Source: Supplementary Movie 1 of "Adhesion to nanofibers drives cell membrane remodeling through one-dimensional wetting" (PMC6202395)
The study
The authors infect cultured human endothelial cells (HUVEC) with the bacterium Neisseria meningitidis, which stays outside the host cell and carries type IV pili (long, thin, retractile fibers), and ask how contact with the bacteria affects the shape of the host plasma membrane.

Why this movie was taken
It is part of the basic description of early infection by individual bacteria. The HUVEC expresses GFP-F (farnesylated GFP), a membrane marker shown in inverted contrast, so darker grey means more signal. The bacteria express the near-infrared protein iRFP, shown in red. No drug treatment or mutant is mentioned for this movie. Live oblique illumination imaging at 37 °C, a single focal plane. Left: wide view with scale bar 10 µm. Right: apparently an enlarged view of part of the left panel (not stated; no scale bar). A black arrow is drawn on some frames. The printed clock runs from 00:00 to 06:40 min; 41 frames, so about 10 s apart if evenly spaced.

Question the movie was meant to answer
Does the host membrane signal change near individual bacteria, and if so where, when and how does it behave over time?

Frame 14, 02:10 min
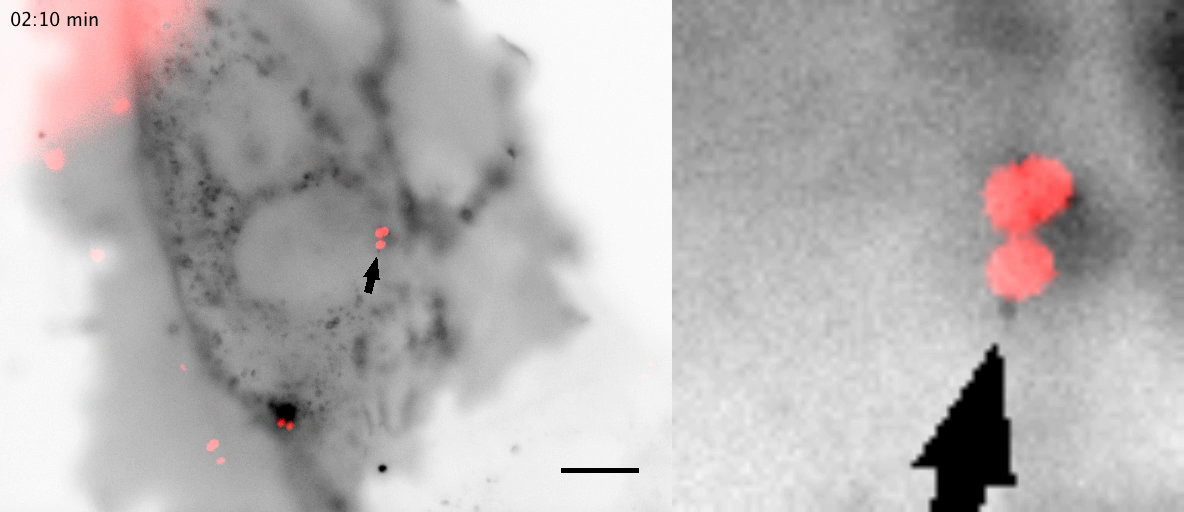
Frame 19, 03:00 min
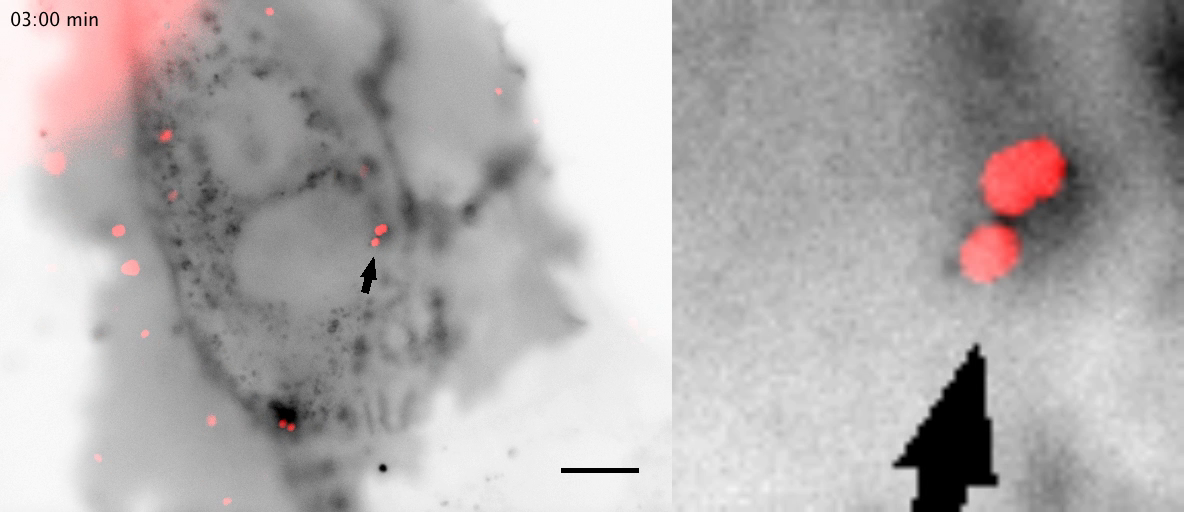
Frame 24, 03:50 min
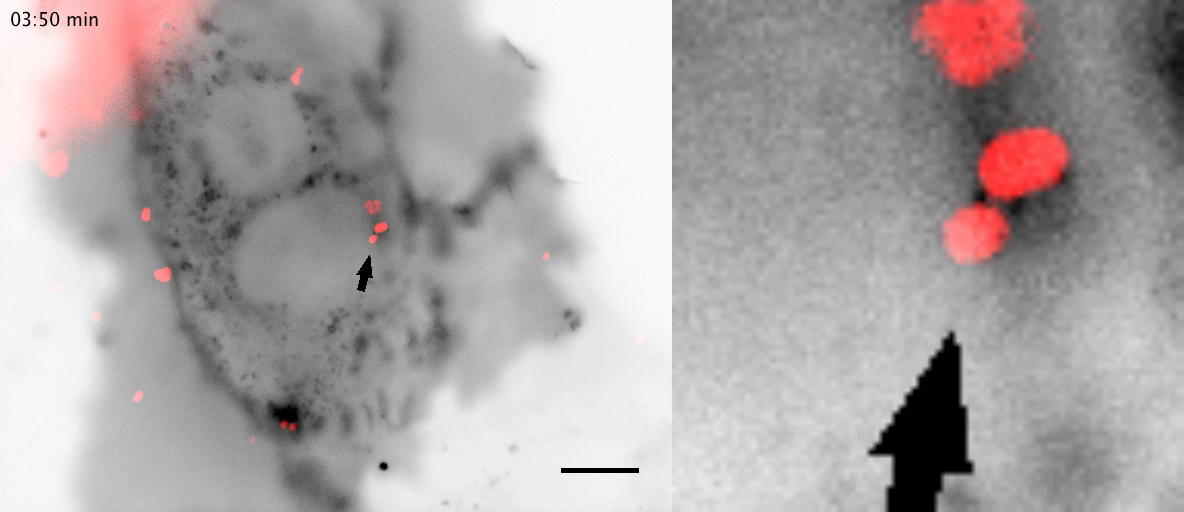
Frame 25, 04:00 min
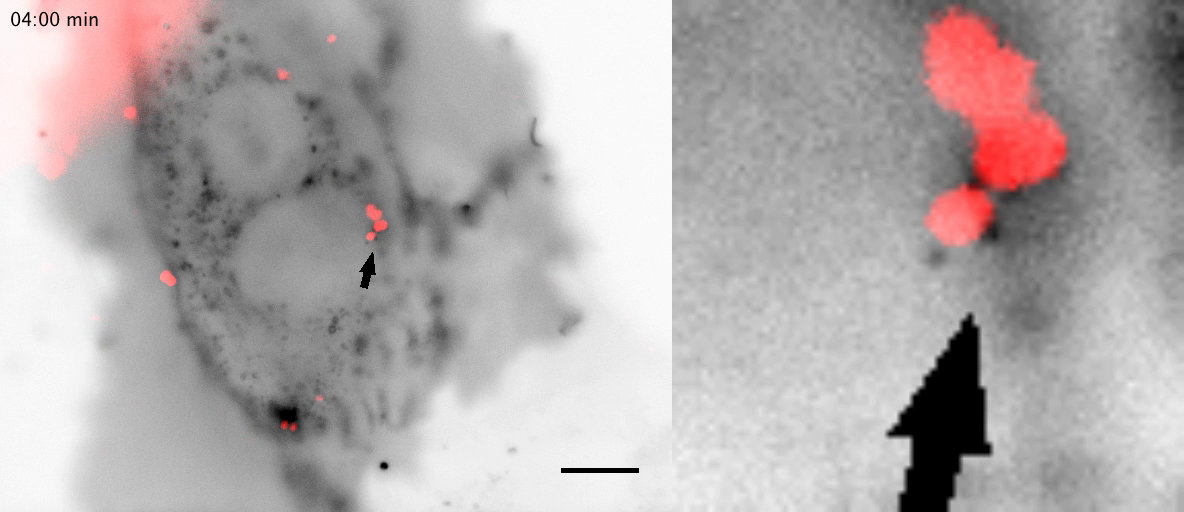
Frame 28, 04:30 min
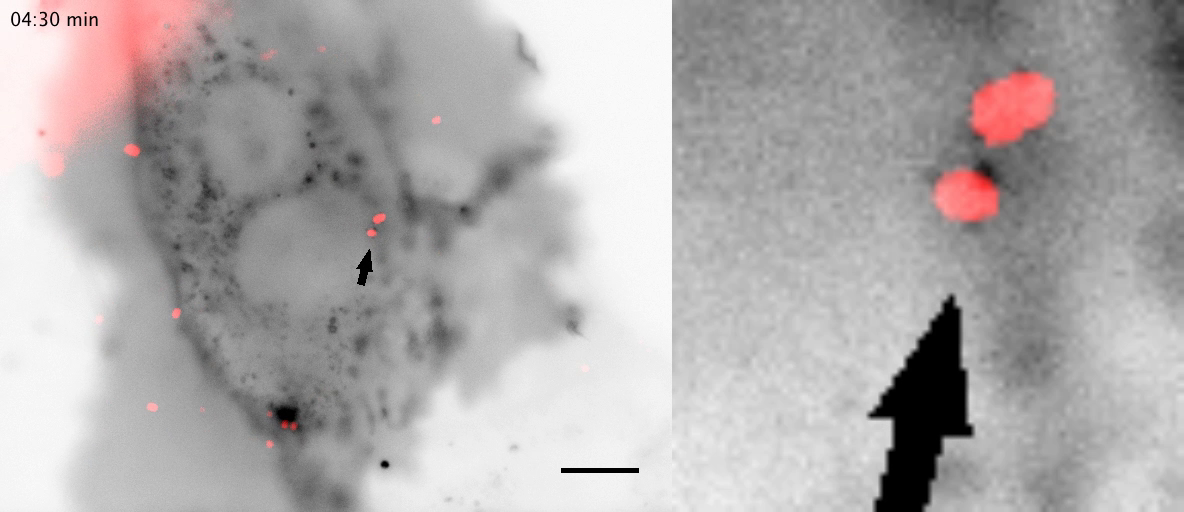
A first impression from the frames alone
Membrane in the gap is often strongest when the two bacteria are farther apart. Seen: spacing is smallest at 01:50-02:10, with no distinct gap deposit. The gap is intense at wider spacings at 02:40, 04:10, 05:20 and 06:20, and fades as the bacteria approach at 02:50 and 05:40-06:00. Exceptions are 03:20-03:30, intense at ordinary spacing, and 04:30-04:40, weaker at wide spacing. Inference: membrane may be drawn out between partners as pili extend or slide, or bridging membrane may push or hold them apart. A wider gap also exposes signal otherwise hidden by the bacterial overlay, although the signal beneath the bacteria was reportedly lost too at 06:00.

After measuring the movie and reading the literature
Membrane between two bacteria barely tracks their spacing
In the one bacterial pair that could be followed, host membrane gathers in the gap and comes and goes, but once the membrane hidden under the red bacteria is counted, its amount follows their spacing only weakly, and what changes it is untested.

When a rounded meningococcus and a diplococcus settle side by side on an endothelial cell, host membrane gathers around them and in the gap between. The first reader thought the gap deposit was often strongest when they were farther apart, and suggested membrane drawn out between partners. There is only one such pair, so everything here is n = 1 pair over 30 frames. The tests that would settle it, many pairs, a second depth plane and a pilus label at about 1 s, could not be run.

The frames are broadly read correctly. Spacing is smallest after landing (1.6 um) and wide at frames 17, 26-29, 33 and 39. Two fades as the bacteria approach (17 to 18, 33 to 37) are real, since they remain when membrane beneath the red overlay is counted in the green channel.

As a rule over the movie, though, the link is weak. Fixed-area gap signal in the six widest frames (34-105) overlaps that in the six closest (44-60). Over all frames rho is 0.14; detrended 0.36, p 0.10 or 0.024 depending on the null; frame-to-frame 0.27; and -0.01 without frames 17 and 26. Exposed gap area follows spacing at 0.89, so summed visible signal separates wide from close frames completely. The closest frames are also the first, before protrusions form. A blurred patch already present lies behind the pair until about frame 27, and gap signal follows signal under the diplococcus at 0.81.

Some results go the other way. Allowing for that patch strengthens the spacing link (0.64), peak and wider-area measures keep 0.42-0.44 after detrending, and puncta elsewhere on the bacteria do not follow spacing. A modest coupling is therefore not excluded.

The shape of the deposit does not favour stretching: its brightest spot stays near the rounded cell while the diplococcus moves away, with a weak stretch between them at the widest spacings. In the single usable pair of fast Movie 5, gap signal varies by 19-28% while the bacteria hardly move; it cannot test wide against close. In Movie 3 a strong deposit sits between close pairs.

The paper appears to print this event as Fig. 1c, with gap deposits at 60 s and 150 s, and reports short-lived protrusions whose disappearance depends on pilus retraction. I found no spacing plot; the peer review file was unreadable. PMC12647851 describes the same tubes without spacing in the passages read.

I conclude that the apparent rule is mainly display and onset over known protrusion turnover. Its cause was not tested; a spacing-coupled bridge remains possible at about one in ten.

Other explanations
Membrane drawn out between separating partners (about 10%, 1 pair). For: the residual link above; frames 17 and 26 are both wide and intense; real fades at 18 and 35-37. Against: the brightest spot stays near the rounded bacterium (SD 8 px; 29-30 px from its centre in frames 27-28); its distance from that cell does not grow with spacing (-0.24), while that from the diplococcus does (0.73, partly arithmetic). At the widest frames, 27-29, net signal is only 53-58 and there is a weak stretch between spot and diplococcus.
Pilus retraction removing membrane as partners approach (about 10%). For: real fades on approach; the paper links retraction to disappearance of protrusions. Against: no consistent frame-to-frame link; no pilus label, so untested.
Bridging membrane pushing them apart (about 3%). For: net signal best matches spacing one frame later (0.45; max-lag p 0.048). Against: not for puncta alone (p 0.43); 10 s sampling is too slow.
Whole-cell focus or bleaching (under 5%): cell mean and sharpness change slowly. Local depth change of the patch cannot be separated in one plane.

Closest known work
Nearest: PMC6202395 (source, opened): apparently the same event, the same dynamic protrusions including in the gap, retraction linked to their disappearance. What is left beyond it is only the spacing measurement, which is weak. PMC12647851 (opened, passages): pili induce host membrane tubes, reduced but persisting without retraction; no spacing analysis in the passages read. Abstract only: PMC13458072 (tubular protrusions, later actin), PMC8132470 and PMC4565587 (pili drive Neisseria attraction and clustering, no host membrane).

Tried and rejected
Raw, surround-subtracted, top-hat, peak, exposed-only and wider gap measures; circular-shift and phase-randomised nulls; quadratic detrending; frame-to-frame differences; lags up to 4 frames; leaving out frames 17, 26, 27 and landing frames. Against my reading: with the phase null, lag-0 links are stronger (net p 0.024, wider disc p 0.004, puncta p 0.09); puncta stay at 0.62-0.65 when frames 17, 26 and 27 are dropped (0.40, p 0.056, without the landing frames too); excluding the ambiguous frames 25 and 32, frames 16-41 give detrended 0.37-0.51 for most measures (p 0.04, the floor of the test), frame-to-frame p 0.05-0.15; wider disc in frames 16-41 frame-to-frame 0.42 (p 0.037); signal along the rounded cell's facing side follows spacing (0.61, p<0.001, not detrended). Frame 25 (diplococcus centre set by hand) and frame 32 (stray red) are less certain. Haze also changes with spacing frame to frame (0.37, p 0.051), so it is not fully independent of the bacteria.

